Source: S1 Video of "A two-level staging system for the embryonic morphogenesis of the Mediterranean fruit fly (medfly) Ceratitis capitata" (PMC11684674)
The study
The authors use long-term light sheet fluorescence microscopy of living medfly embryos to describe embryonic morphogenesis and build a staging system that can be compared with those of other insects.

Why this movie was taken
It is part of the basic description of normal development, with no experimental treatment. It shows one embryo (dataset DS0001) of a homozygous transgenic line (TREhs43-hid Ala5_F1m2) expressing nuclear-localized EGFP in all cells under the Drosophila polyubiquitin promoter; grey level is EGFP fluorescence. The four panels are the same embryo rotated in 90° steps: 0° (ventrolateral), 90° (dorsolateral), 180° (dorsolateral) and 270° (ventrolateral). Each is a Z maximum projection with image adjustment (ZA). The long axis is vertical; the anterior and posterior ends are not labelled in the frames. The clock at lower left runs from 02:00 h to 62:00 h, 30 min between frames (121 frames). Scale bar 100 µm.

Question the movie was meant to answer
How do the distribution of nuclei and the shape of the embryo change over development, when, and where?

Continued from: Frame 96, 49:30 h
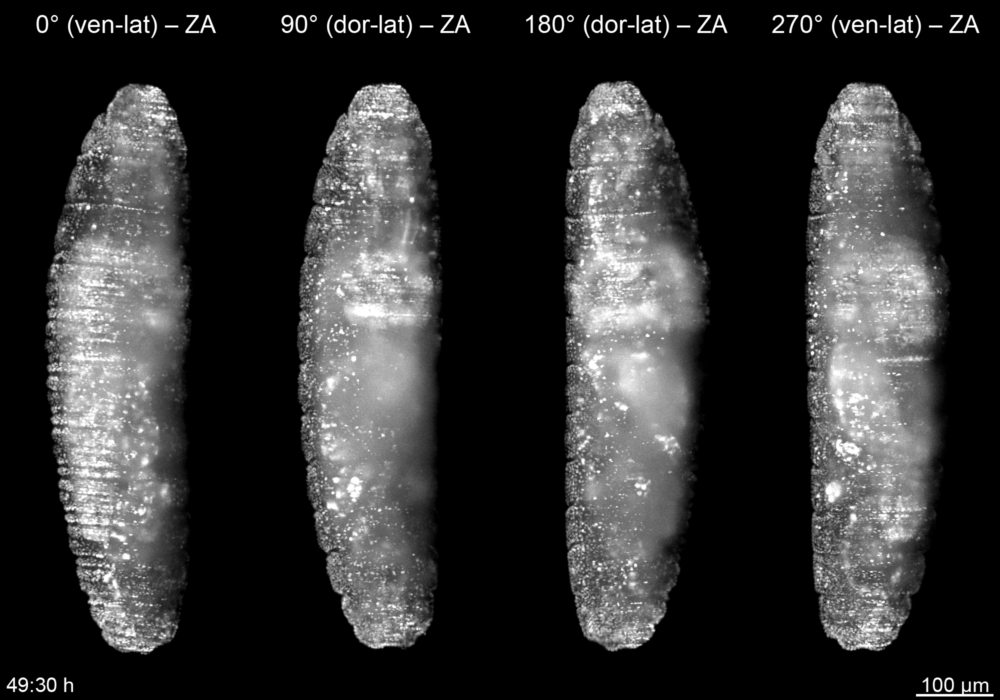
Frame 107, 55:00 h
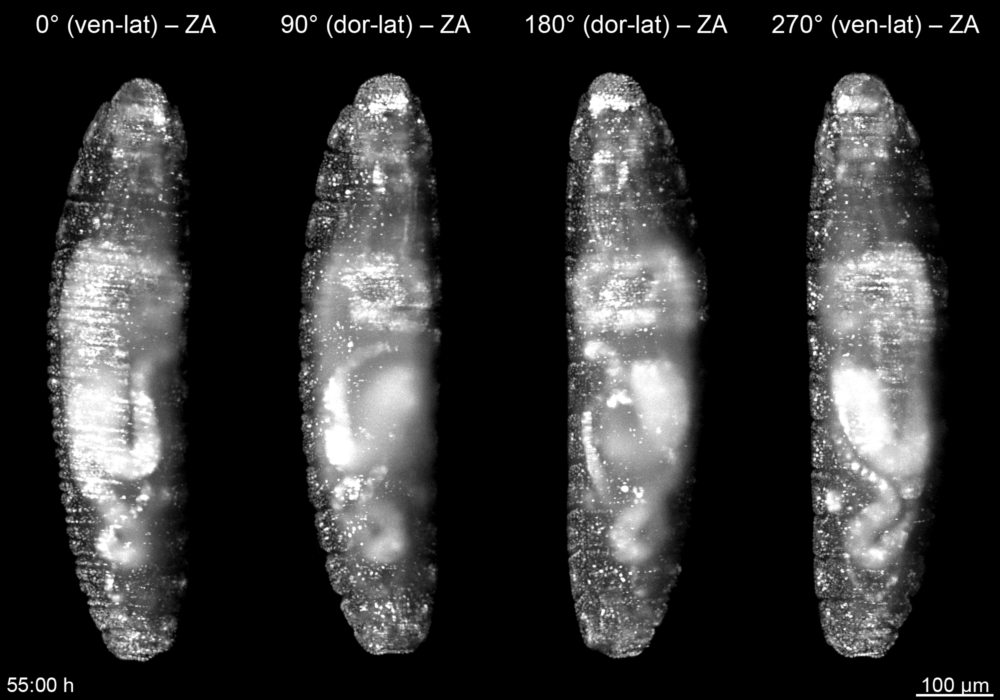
The midgut is turning from a yolk-filled sac into a folded tube. The scattered bright nuclei I described as shifting begin to line a curved edge by 51:30 h. By 53:00 h they form the wall of a U-shaped bend, and another coil, probably hindgut, appears behind it. The loops then brighten strongly by 55:00 h. In *Drosophila*, visceral muscle constricts and folds the midgut; that is probably happening here, while the brightening may reflect gut-cell EGFP, autofluorescent contents, or tissue clearing as yolk is used.

Slender rows of bright nuclei beside the gut are probably Malpighian tubules. The presumptive gonads remain in place.

The nerve cord appears to condense: its rear limit moves forward by roughly 50 µm, mostly before 53:00 h, although gut glow blurs the end. The presumed brain gains a nucleus-poor centre, perhaps neuropil, the fibre-rich core. Dense bright tissue also builds at the head tip from 51:30 h, possibly developing mouthparts or sense organs.

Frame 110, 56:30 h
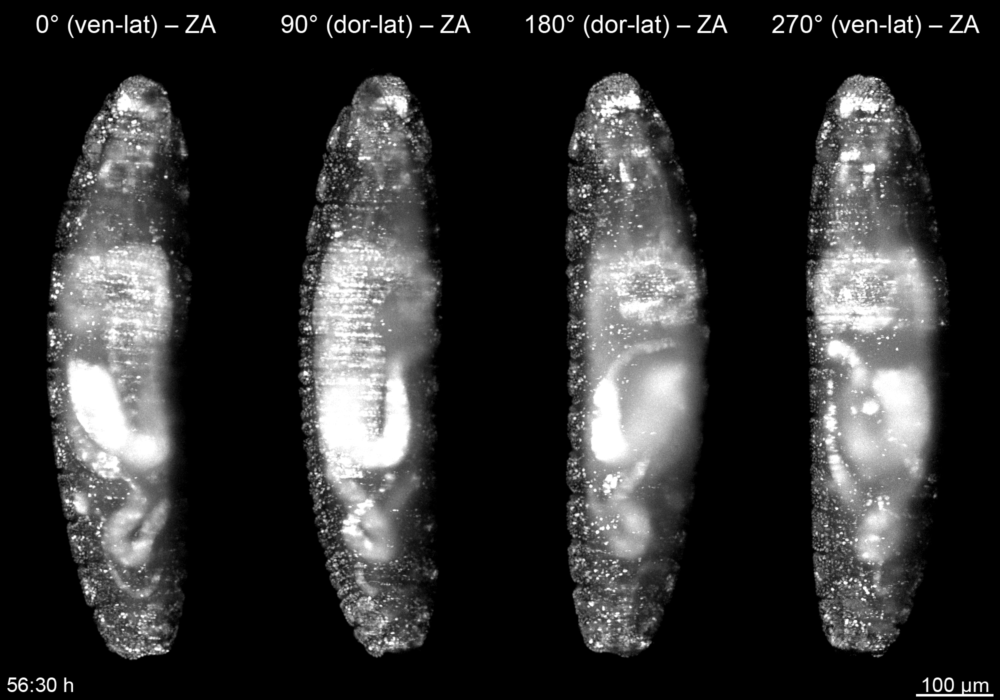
The embryo has rolled by roughly a quarter turn about its long axis inside the eggshell. It keeps its orientation until about 55:30 h, is part-way round at 56:00 h, and by 56:30 h each view shows the side previously seen in its neighbour: the nerve cord and U-shaped midgut bend, for example, have passed from the 0° view to the 90° view. The "dorsolateral" and "ventrolateral" labels therefore no longer fit. Brain, gut and head turn together, while the curved body outline in each view hardly changes, so the embryo most likely turned within a stationary, curved shell rather than the whole egg rotating.

The body-wall muscles probably drive this. In *Drosophila*, late embryos progress from local twitches to coordinated waves and roll before hatching; single contractions cannot be resolved at 30 min intervals.

Compared side for side, the midgut bend and brain change little. The hindgut coil closes from an S into a tighter loop, perhaps through visceral muscle activity or displacement during the roll.

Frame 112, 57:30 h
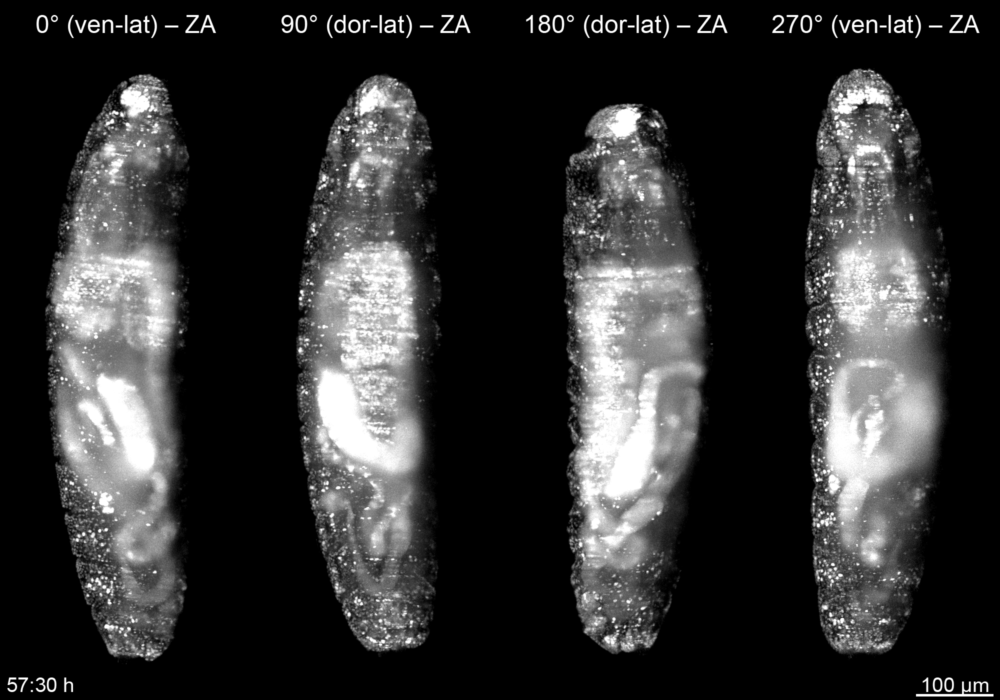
The embryo is now moving as a muscular, late-stage animal, rocking about its long axis and pulling in its head. It seems to roll slightly back by 57:00 h, then turns roughly another quarter turn in the original direction by 57:30 h. The nerve cord passes from the 0° view to the 90° view, and the midgut loop and brain follow it, so the organs turn with the body. This reversal argues against steady drift and supports neuromuscular activity.

At 57:30 h the head tip sits about 40 µm farther back in the 180° view, beside a sharp step, but is extended in the other three. The embryo is turned between views, which are recorded one after another (PMC9200851), so the head probably retracted and extended within this time point and a brief contraction can be glimpsed despite my earlier caution; motion during the scan may exaggerate the step.

Seen dorsally, the presumed brain shows two lobes separated by a nucleus-poor midline, which strengthens that identification. The changed gut outlines mostly reflect the new viewing angle.

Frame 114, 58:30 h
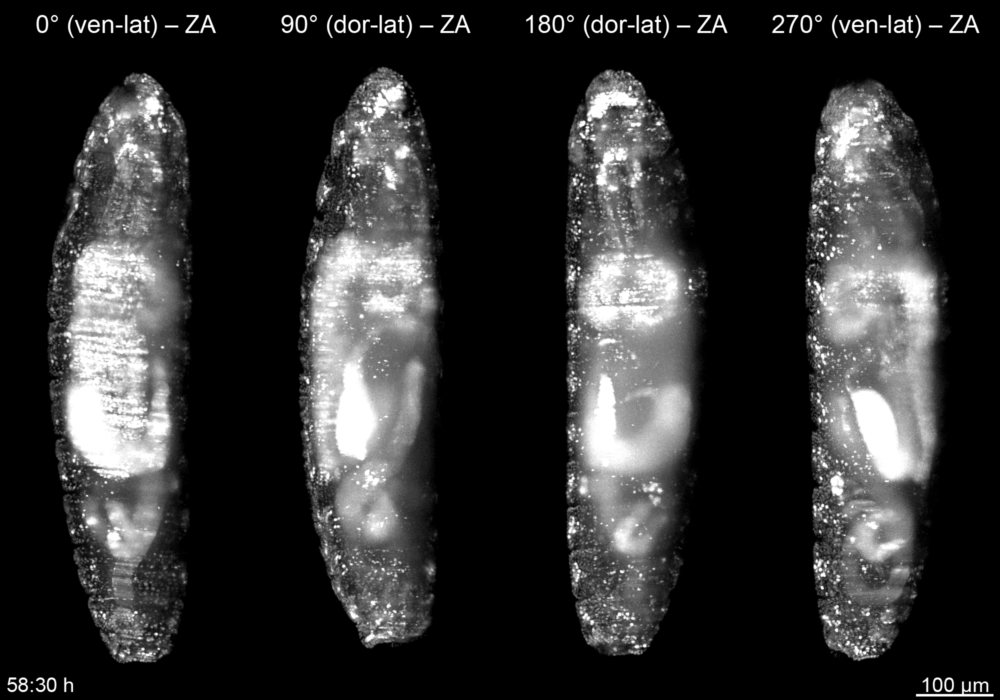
The embryo keeps moving by muscle, and its gut is reshaping on its own rather than only being carried round. It holds nearly the same orientation until 58:00 h, then rolls about a quarter turn back: by 58:30 h the nerve cord has returned from the 90° to the 0° view and the two-lobed brain from 270° to 180°. A second reversal fits alternating neuromuscular activity better than drift.

Between 57:30 and 58:00 h, while the nerve cord stays put in the 90° view, the midgut's closed loop opposite it gives way to two separated bright limbs. This weakens my idea that changed gut outlines mostly reflected viewing angle; visceral muscle is probably contracting, although trunk squeezing could also push the loops.

The head tip, still slightly drawn back at 58:00 h in the 180° view, is extended there by 58:30 h, so its retraction was reversible. Paired strands run from the bright head tissue to the brain, possibly pharyngeal muscles.

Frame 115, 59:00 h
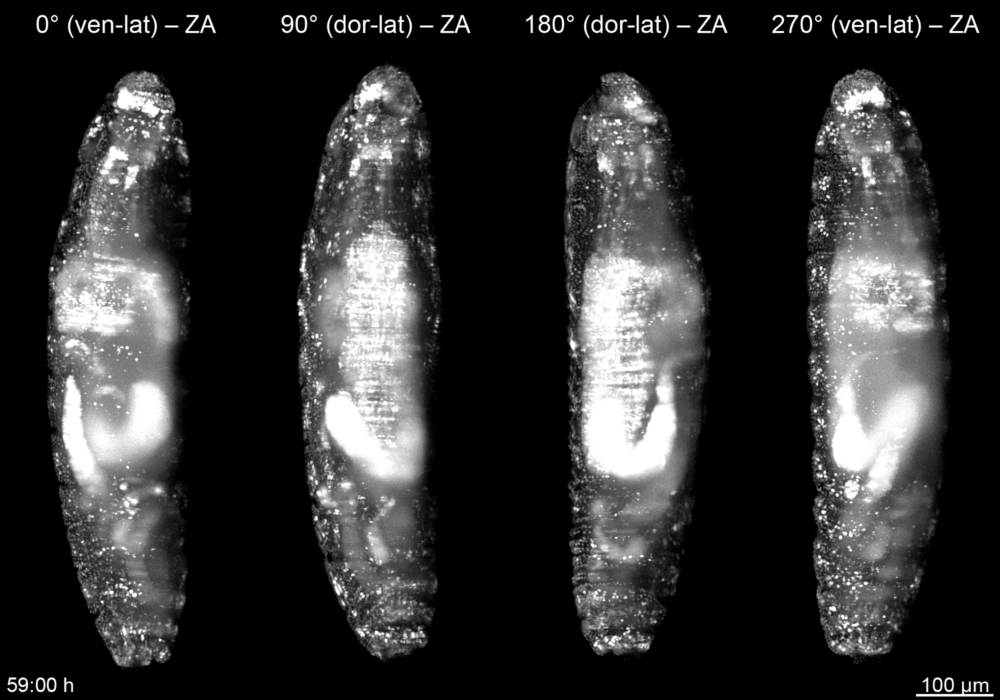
The embryo has rolled again in its original direction, by at least a quarter turn, so its rocking continues. The nerve cord, which faced the 0° view, is now face-on in the 90° view and also partly faces the 180° view, while the brain comes into view at 270° and 0°. Body curvature stays much as it was in each view, again pointing to an animal turning inside a fixed shell, probably through alternating body-wall contractions.

The views no longer fit a single pose. The cord is near the middle at 90° but only somewhat off-centre at 180°, and its front edge lies roughly 30 µm farther forward at 90°. Because the views are taken in sequence, the embryo probably rolled, and its nervous system slid lengthwise, within this time point.

The midgut stays looped. One limb narrows to a beaded tip in the 180° and 270° views, perhaps a visceral muscle constriction, though the new viewing angle prevents a firm comparison.

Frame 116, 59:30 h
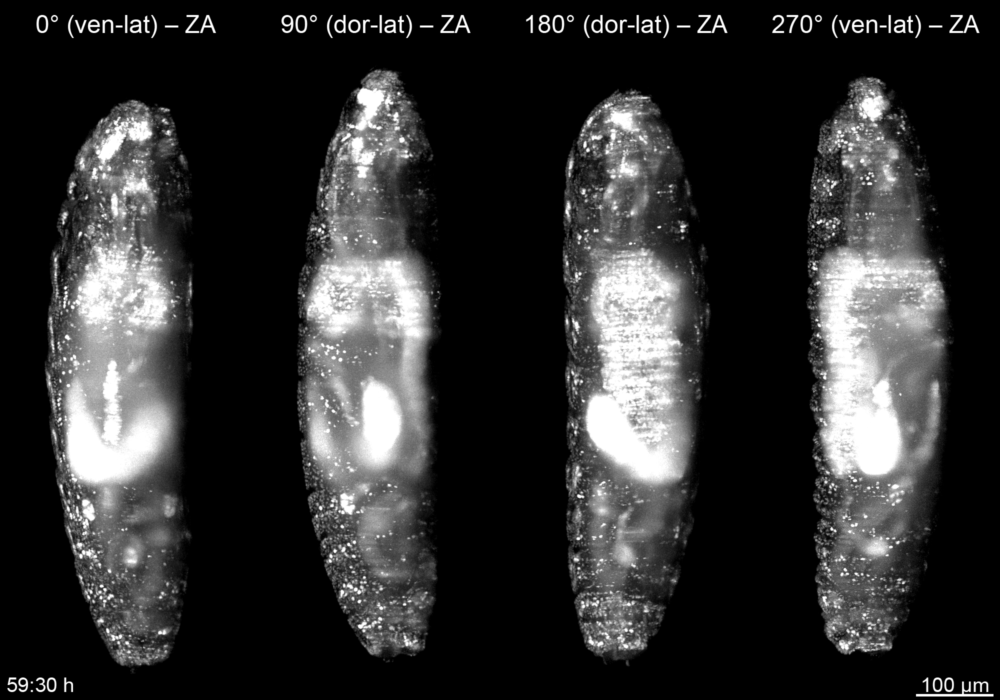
The embryo keeps rolling in its original direction, by about another quarter turn. Its nerve cord moves from the 90° to the 180° view, and the two brain lobes now face the opposite, 0° view. The four views agree on this orientation, so the body was probably steadier about its long axis than at 59:00 h. The ventral side now lies about half a turn from where it was at 58:30 h.

The head, however, was active. Its tip is drawn back about 40 µm at 0° and 25 µm at 180°, but is extended at 90° and 270°. Because the views are taken in sequence, the head probably retracted more than once within this time point, as expected of repeated body-wall or head-muscle contractions. The nerve cord's front edge is back near its usual level, so its forward slide at 59:00 h was reversible.

Comparing matching sides, the midgut keeps its oblique limb beside the cord, but the other narrow limb is now beaded along its length. This strengthens the idea of visceral muscle constriction, though the match in angle is imperfect.

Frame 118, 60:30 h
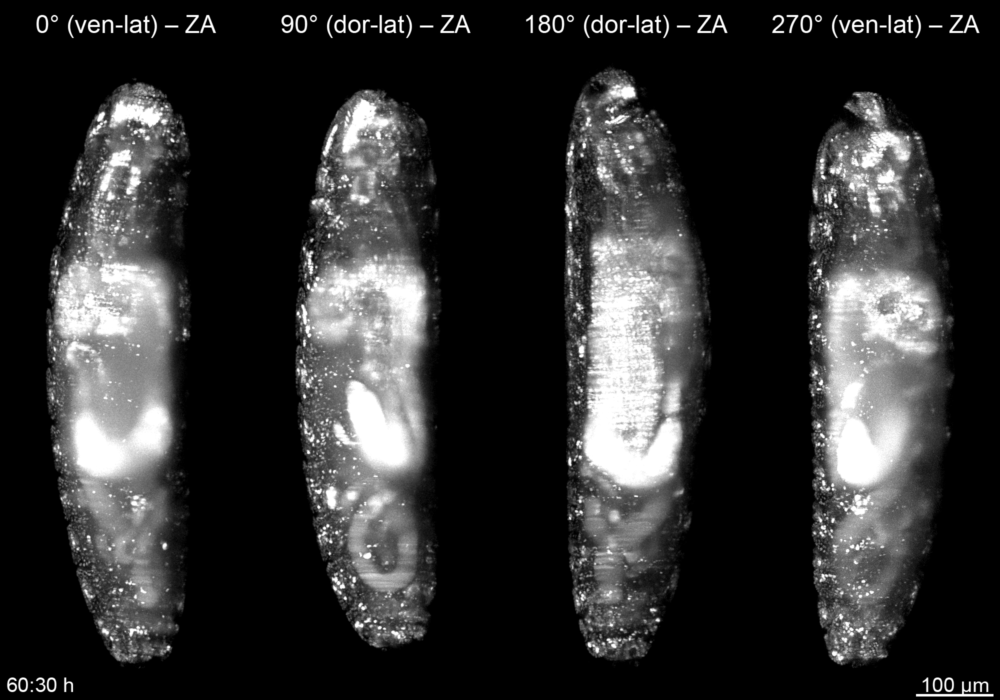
The embryo keeps moving by muscle, pausing before it rolls part-way back. At 60:00 h the nerve cord still faces the 180° view; by 60:30 h it lies off-centre there and the brain lobes shift the same way at 0° and 270°, an apparent turn of less than a quarter. This third reversal again favours alternating contractions over drift.

The head and nervous system also move lengthwise. The head tip is drawn back at 180° at 60:00 h and extended again by 60:30 h, when it looks drawn back at 90° and narrowed at 270°. The front of the central nervous system lies about 20 µm forward at 180° but some 30 µm back at 270°, so it probably slid during the scan.

The beaded midgut limb is no longer visible at 0° by 60:00 h, while a neck pinches another limb at 270°. Shifting visceral constrictions are likely, although rolling complicates the later comparison. Behind it, the hindgut now shows clearly as a ring at 90°, probably a coil turned into view rather than newly formed.

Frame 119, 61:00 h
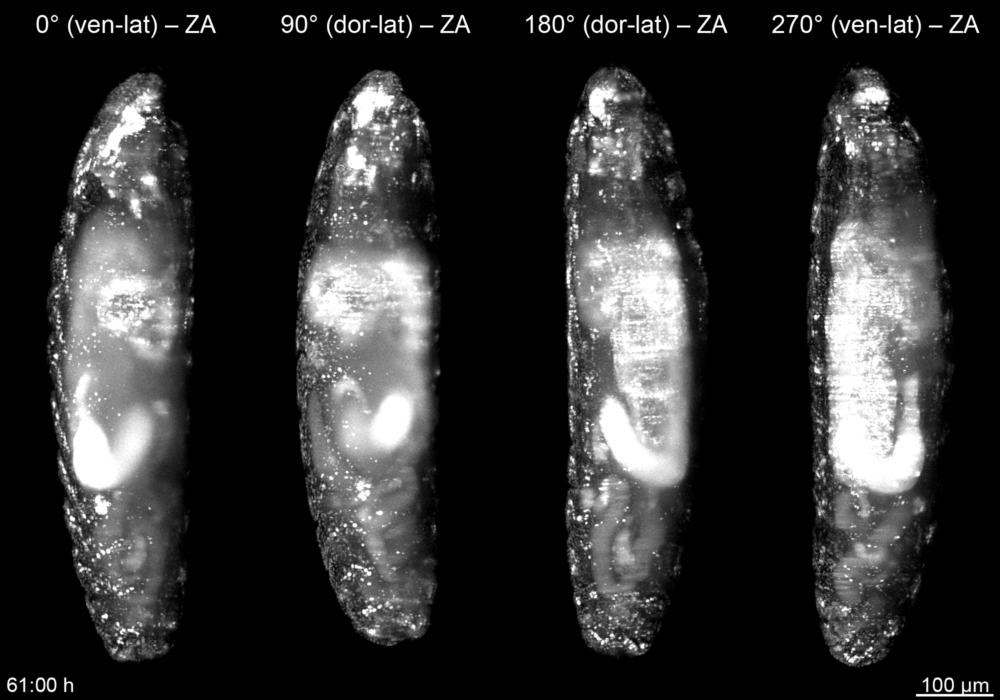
The embryo rolls again in its original direction, by roughly a quarter turn, reversing the partial turn back seen at 60:30 h. Its nerve cord crosses to the other half of the 180° view and becomes prominent at 270°, while the brain lobe with the nucleus-poor centre passes from 270° to 0°. Another change of direction fits alternating body-wall contractions.

The head has relaxed forward: its tip is extended in all four views, having advanced about 25–35 µm at 90° and 270°, so that retraction was also reversible. A step on one side at 0° suggests the head or its neighbouring segments are still flexing.

Comparing matching sides, the midgut limb that was pinched by a neck is now continuous, with a slender front part and a swollen rear. The constriction has probably relaxed, supporting visceral muscle activity, although trunk squeezing could contribute. The hindgut ring reappears at 180° as a narrower loop, consistent with an existing coil carried round and perhaps compressed or tilted.

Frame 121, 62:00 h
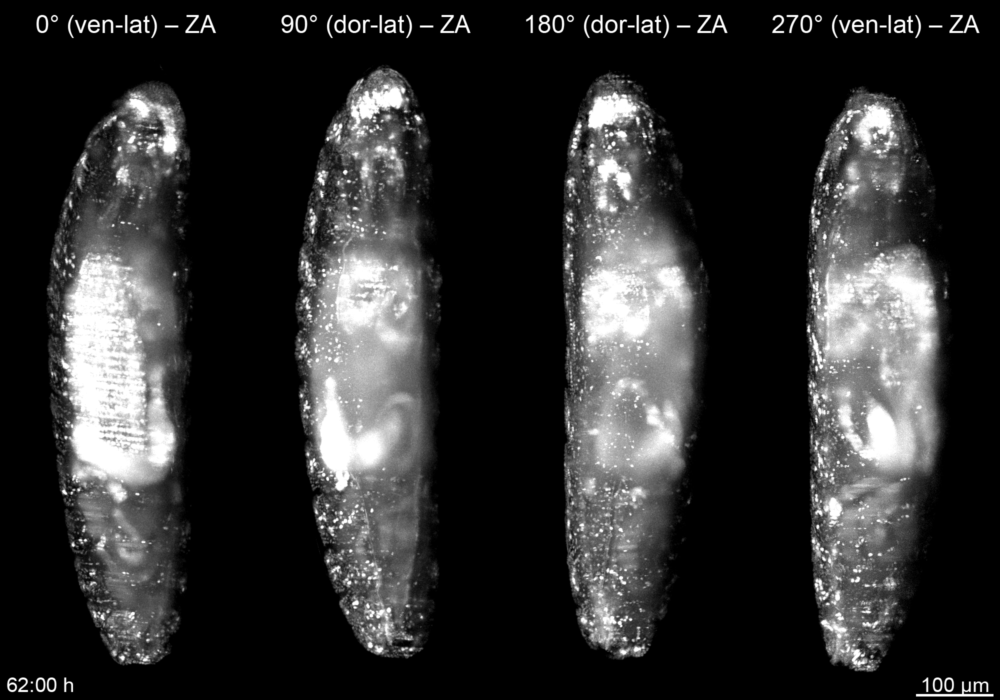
The embryo pauses, then rolls by a quarter turn or slightly more in its original direction. At 61:30 h the nerve cord still spans the 180° and 270° views. By 62:00 h it faces 0°, with brain lobes at 90° and 180°. If each turn took the shorter route, the animal has made about one net revolution since 58:30 h.

Its head flexes again, drawn back about 25 µm at 0° at 61:30 h, then by a similar amount at 270° at 62:00 h while extended at 90°, probably through muscle contraction during the scan.

On matching sides, one midgut limb keeps its slender front and swollen rear, while another shortens from a thick J to a spindle. Visceral contraction is likely, but trunk squeezing or imperfect alignment could contribute.

Fine lines along the posterior trunk, and one beside the brain at 62:00 h, are probably tracheal trunks; gas filling might make them visible, though angle could too. The animal remains enclosed at the movie's end, so hatching is not recorded.

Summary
The medfly embryo builds a larva by first multiplying nuclei in shared cytoplasm, then folding and moving cell sheets, and finally adding muscle-driven movement. At 02:00 h no nuclei are resolved. They reach the cortex by 03:30 h, and a last division wave finishes at the posterior by about 06:30 h. Spacing then holds until about 10:00 h, probably during cellularization. Gastrulation is clear from 13:00 h. The germ band extends over the back, apparently carrying the pole cells inward, reaches the rear of the head by 17:00 h and creeps forward until about 19:30 h while the presumptive amnioserosa is displaced and squeezed. Retraction runs from about 25:00 to 32:00 h and re-exposes a broad amnioserosa. Dorsal closure and head involution follow, with the amnioserosa largely gone from the back by 43:00 h. The presumed brain and nerve cord then become distinct, the cord condenses from about 47:30 h and the midgut loops by 55:00 h. From 56:00 h the animal rolls, reverses and retracts its head, probably by muscle contraction. Hatching is not recorded; it is listed at 62:30 h for this embryo (PMC9200851).

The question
The movie answers the question clearly for the surface and partly for the interior. Nuclei pass from hidden (02:00 h) to sparse at the cortex (03:30 h) to an even cortical layer (06:30 h). They then become regionally patterned: by 15:00 h the ectoderm is crowded, while large, sparse nuclei mark the dorsal presumptive amnioserosa. That region narrows by 21:30 h, broadens by 29:00 h and disappears by about 43:00 h. The smooth outline gains a cephalic furrow at 12:30–13:00 h, segmental furrows by 29:00 h and a transient snout, probably the clypeolabrum, that turns from dorsal to ventral at 33:00–35:00 h. Body length also changes: about 820 µm at 12:00 h, 757 µm at 14:00 h, 710 µm at 26:30 h, 757 µm at 34:30 h, 672 µm at 40:00 h and 740 µm at 44:00 h. Organs dominate from 49:30 to 62:00 h. Early internal nuclei, mesoderm internalization and cell boundaries remain unresolved, and 30 min sampling misses wave directions and individual contractions.

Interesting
1. Nuclei at both poles divided later than the middle in the last syncytial wave, with the posterior somatic nuclei last (05:30–06:30 h), while pole cells stayed in interphase. A second embryo of the study also has interphase nuclei at both poles while its middle is diffuse. The late division is well supported; its cause is not. Uneven cell-cycle regulators or nuclear density could delay it. Imaging every minute with a histone and a Cdk1 sensor would reveal the wave's origin.

2. The extended germ band twisted inside the shell (about 19:30–25:00 h) and then largely realigned. I am moderately sure of the twist, less so of its cause: packing in a confined space or left–right asymmetric forces. The second embryo twists with the same handedness, which hints at asymmetry, but two embryos could agree by chance. Scoring many embryos would test this; changing the confinement would test packing.

3. Late rolling reversed repeatedly, with roughly one net turn between 58:30 and 62:00 h, while the nervous system apparently slid 20–30 µm lengthwise. Movement is certain; net rotation and sliding are less so, because the views are sequential and whole turns could be missed between time points. Fast simultaneous imaging with muscle calcium reporters, and silencing motor neurons, would test whether patterned neural activity drives it.

